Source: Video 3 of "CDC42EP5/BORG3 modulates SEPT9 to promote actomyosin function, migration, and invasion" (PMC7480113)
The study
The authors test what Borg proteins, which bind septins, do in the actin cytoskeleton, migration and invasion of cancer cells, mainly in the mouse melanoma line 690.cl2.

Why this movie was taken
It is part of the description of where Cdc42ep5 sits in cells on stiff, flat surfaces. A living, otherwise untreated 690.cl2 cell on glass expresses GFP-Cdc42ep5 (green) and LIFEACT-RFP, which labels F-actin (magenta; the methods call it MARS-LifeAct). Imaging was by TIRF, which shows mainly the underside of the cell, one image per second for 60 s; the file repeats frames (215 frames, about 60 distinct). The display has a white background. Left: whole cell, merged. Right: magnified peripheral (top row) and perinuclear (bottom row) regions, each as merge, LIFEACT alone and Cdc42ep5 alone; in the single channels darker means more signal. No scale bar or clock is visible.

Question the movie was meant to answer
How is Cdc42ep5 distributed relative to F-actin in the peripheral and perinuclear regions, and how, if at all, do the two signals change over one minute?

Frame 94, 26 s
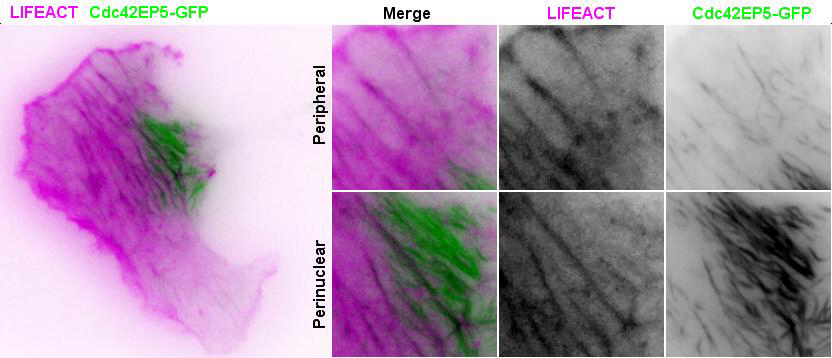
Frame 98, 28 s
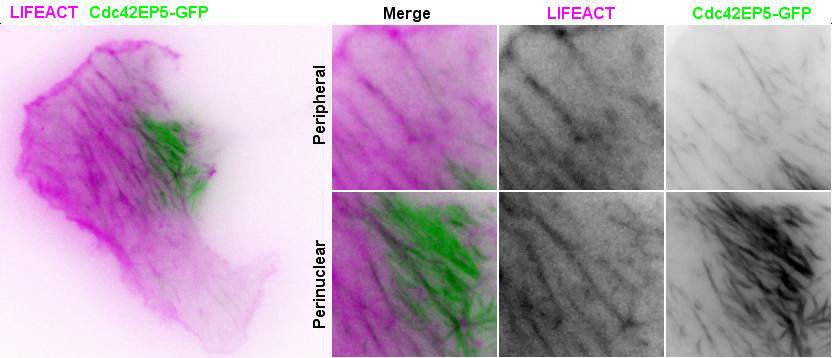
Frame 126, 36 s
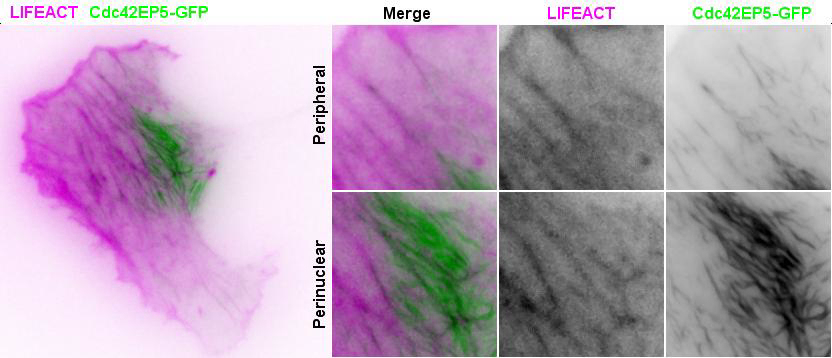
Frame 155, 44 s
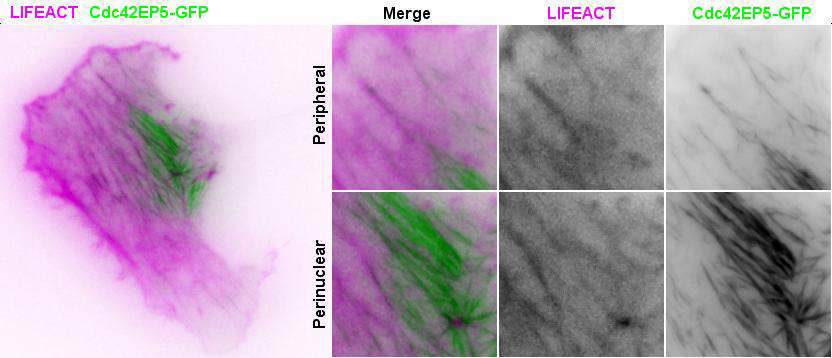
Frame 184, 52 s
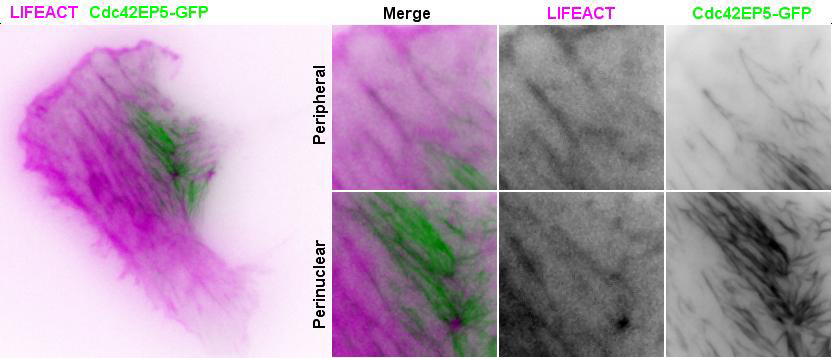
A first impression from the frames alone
A Cdc42ep5 filament closes into a loop and reopens within seconds, just before the actin focus condenses. Seen: a conspicuous loop is present from about 34 s, is nearly circular at 38-39 s, and has opened into splayed filaments by 41-43 s. The nearby actin bundle fades from 32 s and the focus condenses by 44 s. Known: septin filaments can curl into rings when not held on actin. Inference: the loop could be a filament relaxing to its preferred curvature after losing actin tension and then being pulled open as tension returns, which would make it a visible tension readout.

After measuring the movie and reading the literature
A brief loop among Cdc42ep5 filaments
In the one living melanoma cell filmed, strands of a septin-binding protein spreading from a common point formed one clear loop for about four to five seconds, after which the joining arc collapsed while the two side strands remained.

Cdc42ep5 binds septins and decorates perinuclear filaments along actin bundles. The first reader saw a filament close into a loop and reopen, and proposed a readout of actin tension. What that proposal needs most - a tension measurement, a perturbation, a septin label, proof of one continuous strand, and many events - cannot be had from this file. I counted one clear isolated loop in one cell.

The loop is real. The file has 60 distinct images, about one per second. A bright hole beside the actin junction is most strongly enclosed by Cdc42ep5 at images 35-37 (depth 38 grey levels) and is open by image 40 (10 or less). It is a teardrop, about 16 by 10 pixels. The whole-cell view shows it too, so the crop edge did not create it, and the display jump at frame 98 comes earlier.

How it forms is less certain. Spokes leave the hub before closure. The upper one swings from about 20 to 60 degrees as the loop forms. During opening both side strands stay in place while the arc joining them moves inward and disappears. Protein is not lost: GFP in the area stays level while the upper strand strengthens. This argues against the arc simply leaving the TIRF layer. Either neighbouring strands met and parted, or one loop collapsed on itself. I favour the first, at about 50 to 30 per cent, without proof. A strand pulled open should straighten or spread; that is not seen.

The actin evidence is mixed. In favour: the nearby bundle weakens from 0.15 to 0.10 as the loop forms, and the actin focus is at a dip during closure, lower than in all 43 time-shifted comparisons, then brightens. Against: after removing the slow trend the bundle is ordinary during closure; it keeps fading after opening; local LIFEACT did not fall before this loop; and it fell unusually before only 1 of 12 ring-like figures, many of which may be gaps. The focus comparison was chosen after seeing the event. No LIFEACT ring is detectable.

The source text calls these filaments dynamic, actin-aligned and apically wavy. Fig 3D contains an uncommented Cdc42ep5 ring, and Fig 5A shows fans and hooks with Sept9. A relative, Cdc42ep1, forms filaments, arcs and occasional rings in living neural crest cells (PMC10009165). What remains is one example of a loop coming and going in seconds; ten searches of open papers cannot establish that this is unreported.

Verdict: observation confirmed once; tension readout not supported; a new case of a known kind.

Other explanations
1) One continuous strand curls into a loop and collapses or unfolds, without a tension claim, about 30%. FOR: smooth wall; upper limb swings during closure; GFP in the area is conserved as the arc goes; Borg/septin rings of similar size are known. AGAINST: spokes before and after; teardrop with a hub-side stalk.
2) The first reader's whole chain (loses actin tension, curls to preferred curvature, is pulled open by returning tension), about 7%. FOR: bundle contrast falls 0.15 to 0.10 from u32 to u35, and the focus is at a dip in u35-38, lower than all 43 time shifts, then brightens (chosen after seeing the event, slow trend removed, n = 1). AGAINST: the detrended bundle is ordinary during closure (33% of shifts as low); local LIFEACT does not fall before this loop (72nd percentile) and fell unusually before only 1 of 12 ring-like tracks; the bundle keeps fading after opening; limbs do not straighten out or spread; LIFEACT is not tension.
3) Coat around a vesicle or macropinosome, about 8%. FOR: smooth bright interior. AGAINST: attached to spokes, gone in seconds, no LIFEACT ring; no membrane marker.
4) Arc leaving the TIRF field, about 5% as the main cause. AGAINST: GFP in the area does not fall as the loop opens (33-35 at u37-41) and neighbouring limbs brighten.
5) Video artefact, below 3%.

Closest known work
Nearest, opened: PMC10009165: Cdc42ep1-GFP imaged live in frog neural crest 'assembles into filamentous structures, arcs, and occasionally rings'; it colocalises with septin rings, which it says were predicted to form when septins dissociate from actin (citing Kinoshita et al. 2002); with the septin drug FCF rings measure 0.49-1.35 um, against typical septin rings of 0.66-0.68 um. SAME: Borg rings and arcs of similar size in untreated living cells, and the idea of actin release. LEFT AS NEW: one example of Cdc42ep5 forming and losing a loop within seconds; the passages I read do not describe this.
Also opened: PMC13689686, SEPT9 and buckling or severing of actin fibres under excess contraction, actin buckles rather than Borg loops in the passages read; PMC11698036, Borg5 in MDCK cells, no rings in the passages found; PMC9982393, review, septins form bundles, gauzes or rings and favour curved membranes.
Not opened: PMC3653863 (abstract), septin rings and loops in Neurospora; Kinoshita et al. 2002, known here only through PMC10009165.

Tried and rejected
Crop-edge clipping: rejected. Display jump as cause of the actin fading: rejected, normalised bundle contrast does not fall across it. Ring-template score as proof of uniqueness: rejected, gaps score up to 35.0 against 36.6. LIFEACT ring: none above random-site spread. First polar tracker: used only at u34-36, it jumped elsewhere. My earlier statement that limb angles are the same before and after: corrected, the upper limb swings from 20 to 60 deg during closure. My earlier view that the arc may simply leave the TIRF layer: weakened by conserved GFP. Actin fading before ring-like figures: 1 of 12, not supported. Timing test on the single loop: focus dip in its favour, bundle not; post hoc and n = 1.

